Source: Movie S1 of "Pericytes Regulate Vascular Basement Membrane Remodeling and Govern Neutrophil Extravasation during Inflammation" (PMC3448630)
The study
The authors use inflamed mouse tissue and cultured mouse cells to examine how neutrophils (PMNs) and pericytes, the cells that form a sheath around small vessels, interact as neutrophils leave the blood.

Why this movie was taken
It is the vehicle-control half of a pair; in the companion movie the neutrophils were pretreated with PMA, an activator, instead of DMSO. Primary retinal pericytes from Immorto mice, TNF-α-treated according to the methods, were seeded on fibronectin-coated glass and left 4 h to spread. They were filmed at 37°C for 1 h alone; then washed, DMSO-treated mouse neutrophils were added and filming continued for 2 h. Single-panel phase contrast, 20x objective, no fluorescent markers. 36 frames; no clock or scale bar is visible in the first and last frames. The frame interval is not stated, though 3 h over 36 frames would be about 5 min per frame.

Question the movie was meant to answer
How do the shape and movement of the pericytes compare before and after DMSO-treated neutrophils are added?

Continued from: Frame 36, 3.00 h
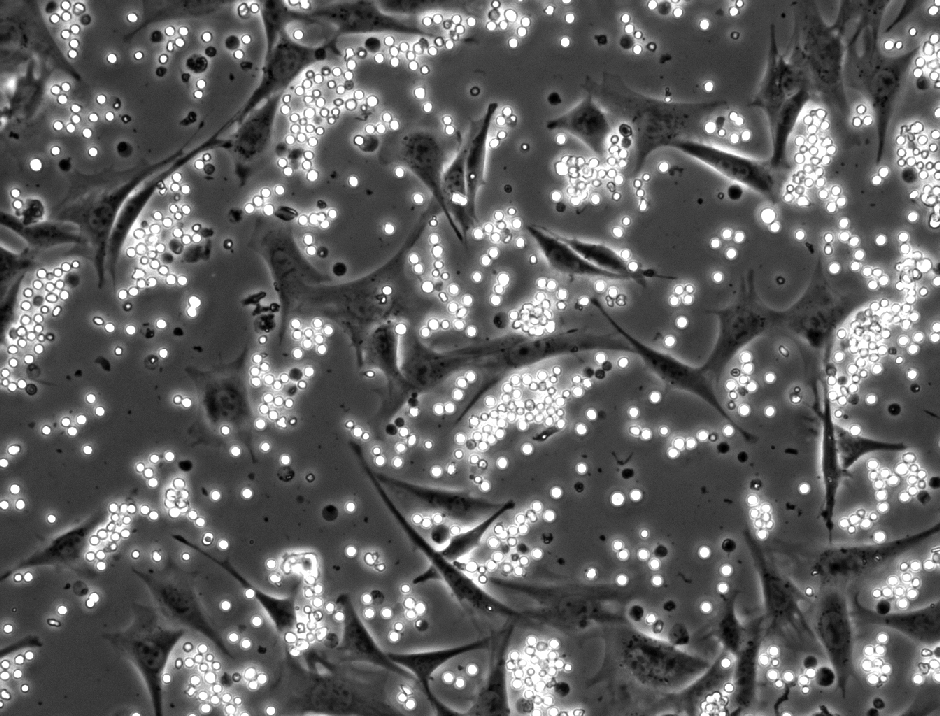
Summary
Pericytes on fibronectin hold their shape by balancing actin-driven spreading, adhesion and actomyosin tension; these mechanisms are inferred from other adherent cells, since no molecule is labelled. Alone (0.00-0.69 h), the pericytes fluctuated: a star-shaped cell pulled in its arms within about 10 min and later re-spread, while others slimmed or broadened with little travel. DMSO-treated neutrophils were present by 0.77 h, had nearly all settled by 0.86 h, and by 1.20 h had gathered into groups and bands, often in the bays along concave pericyte edges. These groups merged, loosened and re-formed until 3.00 h, but ever more slowly: over half the neutrophils shifted more than half a diameter per frame near 1.0 h, about one in eight near the end. Most stayed round, suggesting weak activation, so settling, drift and cell-cell cohesion probably gathered them more than crawling. A minority turned phase-dark, some in place. Several pericytes contracted together at 0.86 h, mostly recovering by 1.20 h; a spindle beside the top-right star, round during the baseline, took until 1.63 h to spread fully. Later changes were individual, with several margins withdrawing around 2.49 h. Most bodies and long processes stayed in place.

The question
Partly answered. Before and after DMSO-treated neutrophils arrived, pericytes mostly stayed put while individual cells slimmed, spread, contracted and recovered. I saw no sustained shared lengthening or shortening: compare 0.00 h with 1.20, 2.49 and 3.00 h. The clustered contraction at 0.86 h was brief and resembles the slimming in the first 10 min of filming, so handling is a likely cause. Some cells did change lastingly: the left-edge star and the pericyte below the right-hand star were narrow by 2.49 h and remained so, while two cells that were round in the baseline ended spread. The wash altered optics around 0.77 h and probably interrupted filming, since the protocol puts it at 1 h; nominal times across it are uncertain. Neutrophils hide some edges, and the baseline is shorter, so a small average change needs tracing of cell length, area and displacement. This movie alone cannot show what PMA-activated neutrophils do to pericyte shape.

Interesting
1. Neutrophils collect in concave pericyte bays (1.20-3.00 h). Pericyte shape may trap them, or weak adhesion may hold them. The pattern is clear, the cause uncertain. Weak binding is plausible: human IL-1β-activated pericytes bound about 7% of neutrophils against 55% for endothelium, and binding rose when ICAM-1 was added [PMC3608600]. Compare inert beads, ICAM-1 or Mac-1 blockade, and gentle flow.

2. Most neutrophils stay round beside TNF-α-treated pericytes, although TNF-stimulated mouse pericytes make CXCL1, which supports crawling in vivo [PMC6303217]. The chemokine may have been too dilute after washing, or the neutrophils poorly responsive. I am fairly confident of the shape, not the reason. Measure CXCL1 in the medium, and add a known chemoattractant to test responsiveness.

3. Phase-dark round cells rise about threefold, from roughly 13 at 0.86 h to 41 at 3.00 h. Some arrive already dark, but several bright cells turned dark where they lay (for example 2.31-2.49 h and 2.57-2.91 h), so many are probably dying neutrophils whose released contents could affect pericytes. The same count in the PMA companion rises further, from about 9 to 67, among visibly fewer cells. Confidence is good for the increase and moderate for death. Count them with a neutrophil marker (Ly6G), annexin V and a membrane-impermeant DNA dye, including a neutrophil-only control.

